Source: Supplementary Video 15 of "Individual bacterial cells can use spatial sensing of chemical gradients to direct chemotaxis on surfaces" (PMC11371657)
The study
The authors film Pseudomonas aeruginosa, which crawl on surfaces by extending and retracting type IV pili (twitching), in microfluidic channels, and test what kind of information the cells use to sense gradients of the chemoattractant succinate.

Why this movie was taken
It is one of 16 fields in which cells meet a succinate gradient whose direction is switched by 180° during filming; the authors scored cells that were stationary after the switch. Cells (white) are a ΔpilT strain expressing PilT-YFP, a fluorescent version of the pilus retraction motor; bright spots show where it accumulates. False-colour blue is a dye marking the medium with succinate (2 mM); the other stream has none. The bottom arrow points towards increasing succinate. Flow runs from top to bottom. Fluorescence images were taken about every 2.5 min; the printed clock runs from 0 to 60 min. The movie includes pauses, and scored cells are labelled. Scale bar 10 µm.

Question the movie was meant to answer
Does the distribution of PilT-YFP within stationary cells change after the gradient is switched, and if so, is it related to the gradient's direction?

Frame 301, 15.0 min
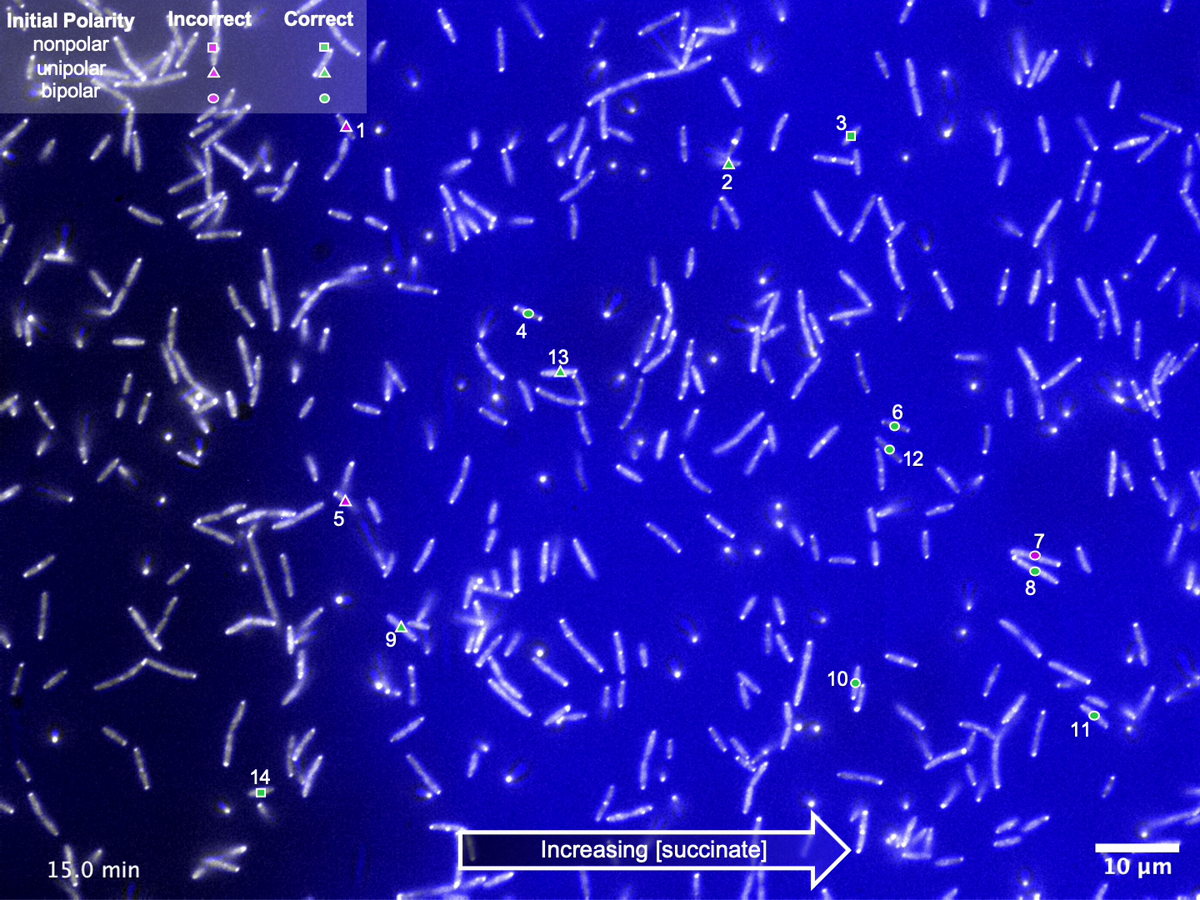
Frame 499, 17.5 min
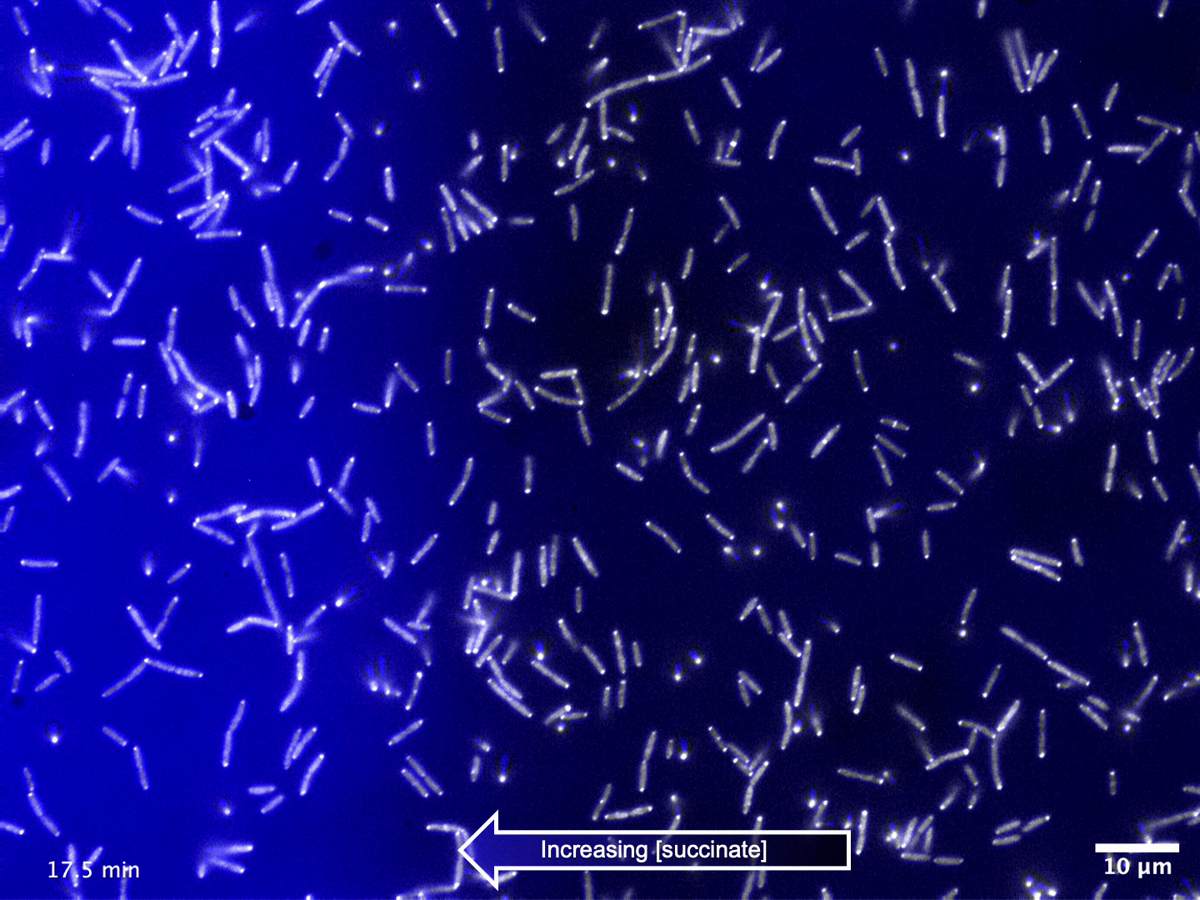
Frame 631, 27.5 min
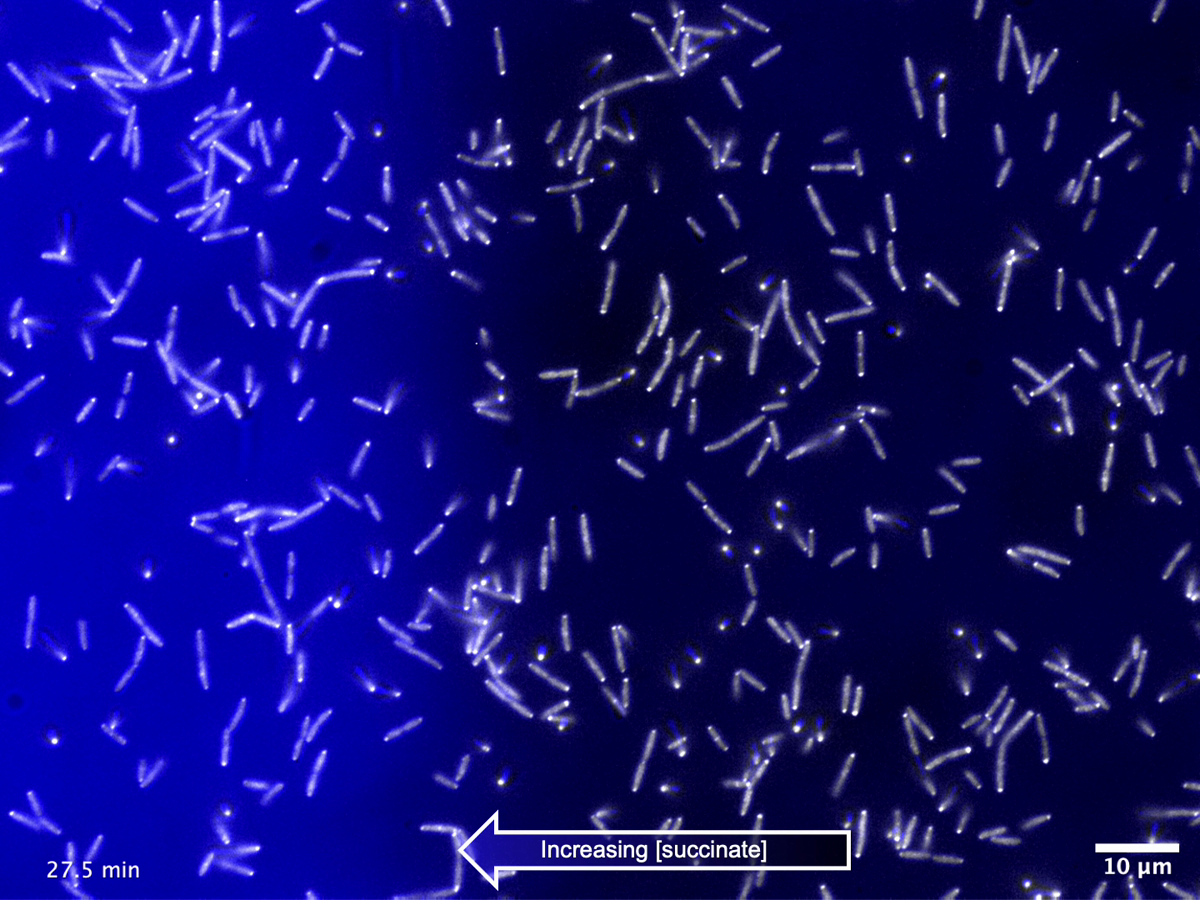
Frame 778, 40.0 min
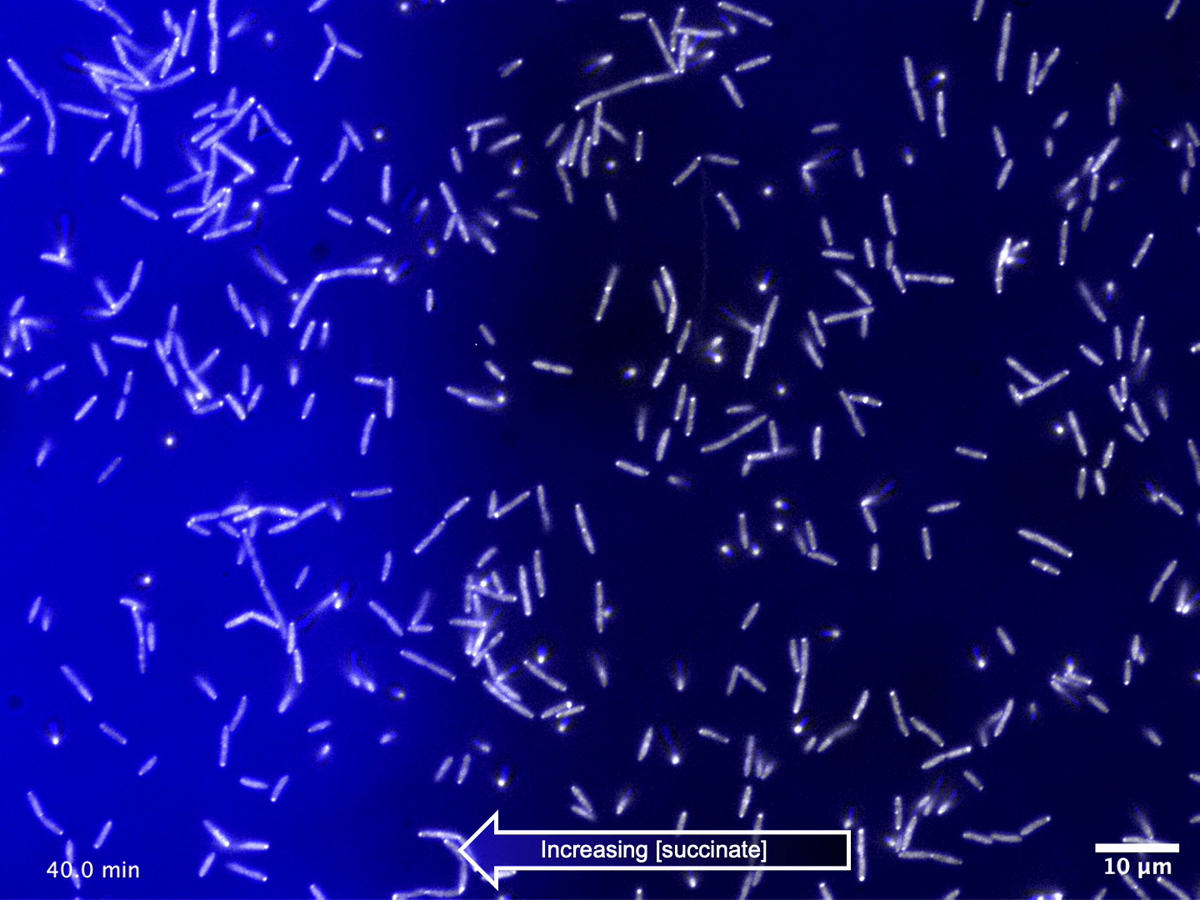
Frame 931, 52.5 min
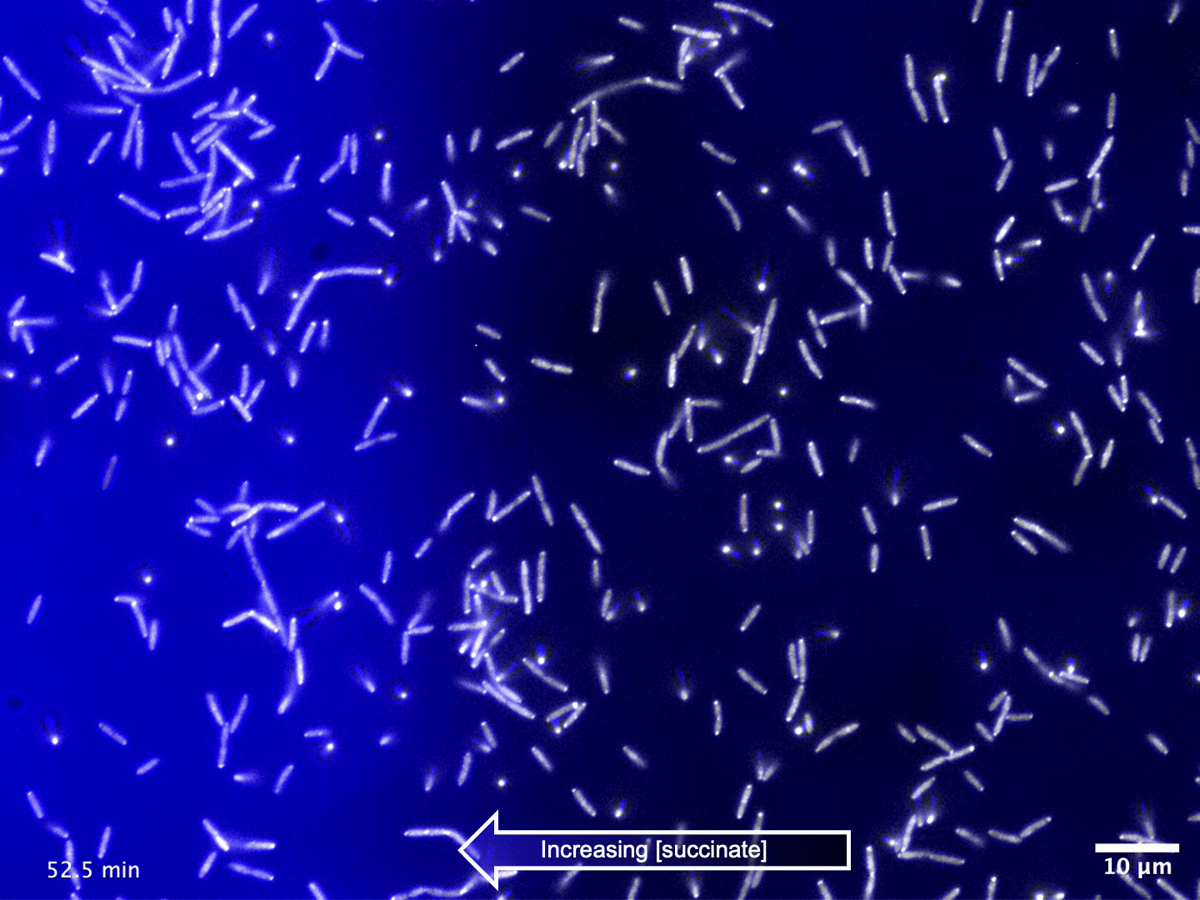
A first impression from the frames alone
Two of three errors occur where the gradient is steepest, after a period of apparently correct polarity. Cells 1 and 5 hold most polar PilT-YFP at the succinate-facing pole from 17.5 to 22.5 min, then lose it. The far pole takes over by about 30 min in cell 5 and 35 min in cell 1, and cell 5 then crawls down the gradient. Yet these cells sit in the band where the poles should differ most in succinate, while only one of ten cells on the shallow depleted side is marked incorrect. Simple spatial sensing predicts the fewest errors on the steep slope. Possible explanations are adaptation that releases the favoured pole, spontaneous reversal, sensing of relative rather than absolute difference (which could be larger at low concentration), or chance with very few cells.

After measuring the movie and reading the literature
No sign that steep gradients cause polarity errors
Two crawling bacteria did move their pilus motor from the food-facing pole to the opposite pole about 13-18 minutes after a food gradient was flipped, but they were not on the steepest part of the new gradient, their earlier 'correct' phase follows from how cells were scored, and among 56 scored cells in six movies errors were not detectably more common on steep slopes (2 of 8 against 9 of 48).

The first reader saw two of the three mis-scored cells, 1 and 5, near the dye boundary and asked why cells whose poles should differ most in succinate would choose the wrong pole after first choosing the right one.

The swap is real in both cells. PilT-YFP sat at the succinate-facing pole from 17.5 to 22.5 min, faded, and was stronger at the far pole from 30 min, clearly by 35 min in cell 1. Cell 5 then crawled down the gradient; cell 1 moved from 40 min.

What the claim needs, and could not be done: pooling all 171 events against slope, and measuring basal reversals without a gradient. The cause of these two swaps is therefore untested. On what was measured, the framing fails on three points.

Place. When the gradient flipped, the boundary shifted right. Cells 1 and 5, near the midline before, then stood on the high-succinate shoulder, about 1.6 mM and 61% of peak slope. The steepest scored position belonged to cell 9, which was correct, with about 0.22 mM along its body against 0.09 and 0.15.

Order. The Methods exclude cells whose new leading pole already held PilT before the switch. An initially unipolar cell scored incorrect must therefore start with PilT at the pole that becomes high-succinate. Cell 5 was strongly polarised that way at 12.5 min, cell 1 only weakly; cell 1 did brighten there by 17.5 min, which this rule does not explain.

Repetition. In six movies I read 56 scored cells, 11 incorrect. On slopes at least half the peak 2 of 8 were errors, elsewhere 9 of 48 (p=0.65); without the discovery movie, 0 of 5 against 8 of 37. Looser cuts that include the discovery movie lean slightly the other way (3/11 against 8/45), never significantly. The data cannot show that steepness helps, and do not show that it harms.

What remains is ordinary. The authors expect a minority of errors from basal reversals, report more errors among cells that saw succinate rise, 12 of 51 against 10 of 110, and a weaker response of moving cells at high concentration. Cells 1 and 5 fit, although my subset is not significant (6/20 against 5/36, p=0.17; 4/17 against 4/25 without this movie), and cells 7 and 14 do not fit. Neighbours touched the favoured pole of each cell before it was lost, and collisions can reverse these bacteria, but correct cells had contacts too. Dye values are display-scaled, not calibrated.

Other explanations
Rivals 1 and 2 can act together with the main explanation.
1. High absolute succinate weakens the response (paper's Weber or saturation idea). For: both cells went from about 1.03 to 1.59 mM; relative difference 0.06 and 0.10 against 0.17-0.36 in correct cells 9, 13, 4; paper 12/51 errors for rising against 10/110 for falling, p=0.024. Against: my subset 6/20 against 5/36, p=0.17, and without the main movie 4/17 against 4/25, p=0.69; cell 14 correct at about 1.8 mM with relative difference 0.006; cell 7 wrong at about 0.1 mM. Contributor: about 35%, untested for these cells.
2. Contact-triggered reversal. For: a neighbour's bright pole touches cell 1's favoured pole at 20 min and another lies beside cell 5's from about 22.5 to 27.5 min, just before each loss; collision reversals are known. Against: correct cells 9, 13 and 2 also have contacts; no blinded count was made, so untested. About 30%.
3. Adaptation releasing the favoured pole. For: cell 1's pole brightened by 17.5 min, with no contact yet, then faded. Against: cell 5 did not brighten (2.08 at 12.5, 1.93 at 17.5 min); 1 of 2 cells. About 10%.
4. Steep slope itself causes errors. For: 2/3 in this movie. Against: 0/5 in the others. About 5%.
5. Tilt or focus. Cell 5 is partly out of focus at 12.5-15 min but flat from 17.5, and movement follows the new pole. About 3%.

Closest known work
PMC11371657 (source paper, opened): same cells and error class, errors put down to basal reversals and commoner with rising succinate; differs in not sorting stationary-cell errors by slope. PMC10519157 (2023 mechanotaxis paper, opened, passages): P. aeruginosa reverses polarity spontaneously or on collision; no chemical gradient. PMC5085096 (eukaryotic chemotaxis, relative steepness; abstract listing only, not opened) and PMC9734745 (twitching towards antibiotics; listing only, not opened) are leads. Left as new: only a small null comparison of errors with slope in 56 events, not a finding.

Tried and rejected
Errors by relative slope, steep against rest: at 20% 3/13 v 8/43; 30% 3/12 v 8/44; 40% 3/11 v 8/45; 50% 2/8 v 9/48; 60% 2/7 v 9/49; 70% 0/4 v 11/52. Slightly higher on the slope at all but the last cut, entirely through the discovery movie at 50% and above. By distance from midline: 8 um 0/6 v 11/50; 12 um 2/12 v 9/44; 16 um 4/15 v 7/41; 20 um 4/17 v 7/39; 25 um 4/25 v 7/31; no p below 0.3. Without the main movie errors lie farther from the midline (median 58 v 25 um, p=0.03, uncorrected; p=0.12 with clipped movies also removed): not claimed. Rising-concentration enrichment not significant in my subset. A check gave no output and was rerun as a check. Contacts were viewed, not counted.

